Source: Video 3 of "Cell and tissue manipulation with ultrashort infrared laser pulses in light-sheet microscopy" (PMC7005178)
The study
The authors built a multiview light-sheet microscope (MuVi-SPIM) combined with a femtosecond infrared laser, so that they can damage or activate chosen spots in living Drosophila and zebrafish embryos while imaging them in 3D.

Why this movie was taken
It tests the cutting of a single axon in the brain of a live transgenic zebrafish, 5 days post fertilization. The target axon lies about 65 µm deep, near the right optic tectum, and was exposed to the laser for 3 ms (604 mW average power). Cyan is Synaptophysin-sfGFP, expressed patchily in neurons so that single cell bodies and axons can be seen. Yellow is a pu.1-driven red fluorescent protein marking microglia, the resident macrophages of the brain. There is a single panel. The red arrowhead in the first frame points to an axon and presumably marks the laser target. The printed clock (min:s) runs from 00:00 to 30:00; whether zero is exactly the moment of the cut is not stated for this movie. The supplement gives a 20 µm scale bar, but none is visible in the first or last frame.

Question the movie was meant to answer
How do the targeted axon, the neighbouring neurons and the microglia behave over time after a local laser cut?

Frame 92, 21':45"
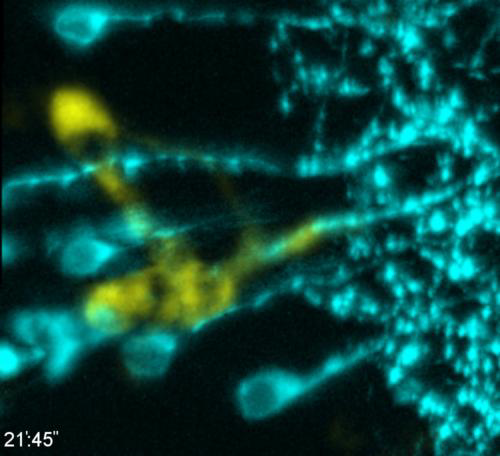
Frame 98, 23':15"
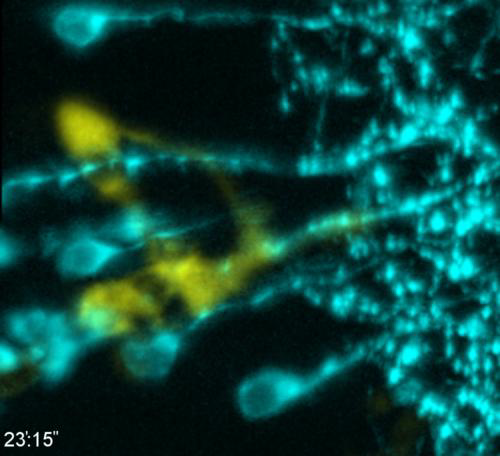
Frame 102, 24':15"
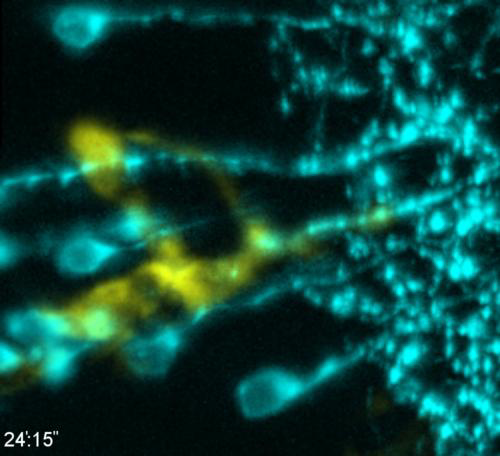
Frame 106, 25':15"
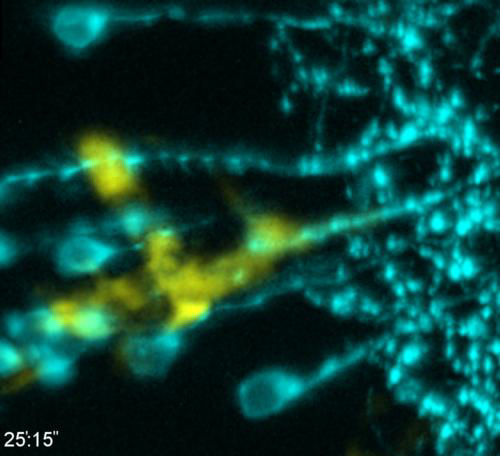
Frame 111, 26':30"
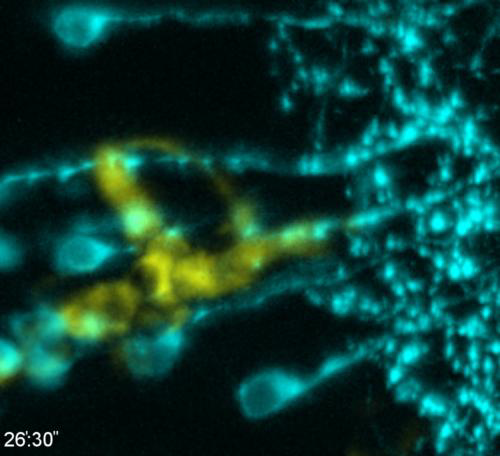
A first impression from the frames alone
The severed axon slides bodily inward and probably parts a second time at the neuropil edge. Seen: beads on the distal axon move toward the wound while the upper axon and neuropil puncta hardly move. From about 26:45 the signal thins at the neuropil edge, and the outer segment then slides in and merges into a clump. Established: zebrafish lateral-line axons start fragmenting only about three hours after a cut (PMC3780720). Inference: tension breaks the shaft where presynaptic attachments in the neuropil hold it, leaving the terminals behind. This would be mechanical removal of an axon shaft well before ordinary degeneration. Axonal recoil or an exit from the imaged depth at the break point is still possible.

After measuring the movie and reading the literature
Cut axon slides towards microglia and seems to part
In one fish, about 20 minutes after a laser cut, the far piece of the cut nerve fibre slid about 6-10 micrometres towards gathered microglia and its label parted again at the edge of the synaptic layer; whether microglia pulled it and whether the fibre truly broke were not tested.

What would settle the cause and the break cannot be tested here: there is no microglia-free fish, no membrane label and no second axon cut. Everything below is one axon in one fish.

In that axon the sliding is real. For most of 20 minutes the far piece of the cut shaft is still. A microglial process then reaches its wound-side end, and within about a minute the beads start inward. All 13 tracking points on the inner shaft moved towards the wound, and the 11 followed to frame 112 or later went about 4-10 µm (scale estimated). Beyond the neuropil edge the 4 points that could be followed stayed put. On three uncut axons the same tracker gave small shifts of mixed sign, up to 11 px, and lost 10 of 34 points. Neuropil patches hardly moved.

The label also parts a second time. The shaft tapers at the neuropil edge and a gap is visible from 26:45. It then widens by about 10 µm as the tail runs in to a clump overlapping microglia. The darkness of the gap proves nothing, because uncut axons are as dark between their beads; only the widening counts.

Whether the shaft tore is close to even. The spacing near the edge first grows by half, as under tension, but eases about two minutes before the gap. Cyan in the inner shaft also rises by half. Both could mean that axon was being drawn out of the neuropil past a fixed neighbour. The marker labels vesicles, so an empty tube could also remain.

That microglia pull is inferred. A free end cannot tow itself towards the wound, and only microglia are seen holding it. Beads move inward while processes creep outward, so this is not colour leakage. Against it, bead speed does not follow the movement of the process tip (r = -0.01), and one of two contact periods, the earlier, brought no lasting slide. An axon contracting by itself against a microglial anchor would look alike.

The paper mentions dragging by a microglia at 8.5 minutes, some 12 minutes before this slide; its Fig 3d and supplement do not show the parting. The nearest mechanism is microglia pulling astrocytic processes in the wounded zebrafish tectum; flies tear neurites by force. What remains new is a measured late slide and a second parting, once.

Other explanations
(a) Shaft pulled out of, or paid out from, the neuropil past a fixed neighbouring neurite, with no break: 25-30%. For: stretch eases before the gap; cyan in s=0-180 rises about 50% from f82 to f108 (1384 to 2119) with little loss beyond. Against: the outer line looks continuous with the target in frame 1, and the shaft tapers just before the gap.

(b) Label, not axon, moves: vesicles drawn along, leaving a thin unlabelled tube, about 15-20%. For: vesicle marker; gap no darker than uncut axons; a faint strand remains at f119-125, though it carries yellow. Against: a long stretch moves together and thickens into a clump.

(c) Contraction by the axon itself with microglia only as anchor: 15-20%, as an alternative source of force; not separable here.

(d) Elastic recoil from the laser cut: under 5%; starts 20 min late, accelerates, and points the wrong way.

(e) Loss of focus: under 5%; puncta on both sides stay sharp.

(f) Drift or splicing: excluded; drift 2-3 px, only frames 1-5 are repeats.

(g) Ordinary fragmentation: unlikely at 27 min with one gap; zebrafish lateral-line axons take about 3 h, a different nerve.

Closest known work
PMC11487088 (opened, passages) is nearest in mechanism: in larval zebrafish tectum stab wounds microglia adhere to astrocytic processes and pull them; severing the contacts shows tension. Same: microglial traction, same tissue. Differs: astrocytic processes about 6 h after a stab, no cut axon, no break in passages read.

PMC7005178 (source, opened in passages): same event; dragging in one sentence, no measurement, no second parting.

PMC9856751 (opened, passages): fly dendrites torn by tissue movement; authors suggest engulfment forces might break pruning axons. Differs: insect, pruning, other force.

PMC4553390 (opened, passages): microglia engulf UV-killed zebrafish spinal neurons, axons bleb; no sliding seen in passages read.

PMC3780720 (opened, passages): lateral-line fragmentation about 3 h, clearance about 5 h. Differs: peripheral.

PMC4585148 (abstract opening only): cultured microglia exert traction.

Left as new: in one axon, the measured late slide and the second parting at the neuropil edge with the outer piece left behind.

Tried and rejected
Process-tip velocity against bead velocity: no relation (r = -0.01; best 0.36), counts against a simple grab-and-retract cycle. Gap darkness as proof of a break: rejected, uncut axons are equally dark between beads. Single snap at peak stretch: not supported, spacing eases about 2 min before the gap. Stub rebound: seen in one patch but contaminated; a neighbouring patch locked on a false match of -5 px. First bead tracker jumped between beads and ran off one end, replaced by row-to-row correlation, which still loses 10 of 34 control start points and errs by up to 11 px. Signal conservation: cyan in s=0-180 rises about 50%, which leaves pay-out open. Yellow leakage: none in three of four frames; the fourth gave 20.8 against 10. Drift and duplicates. Movie 2 has no comparable axon.

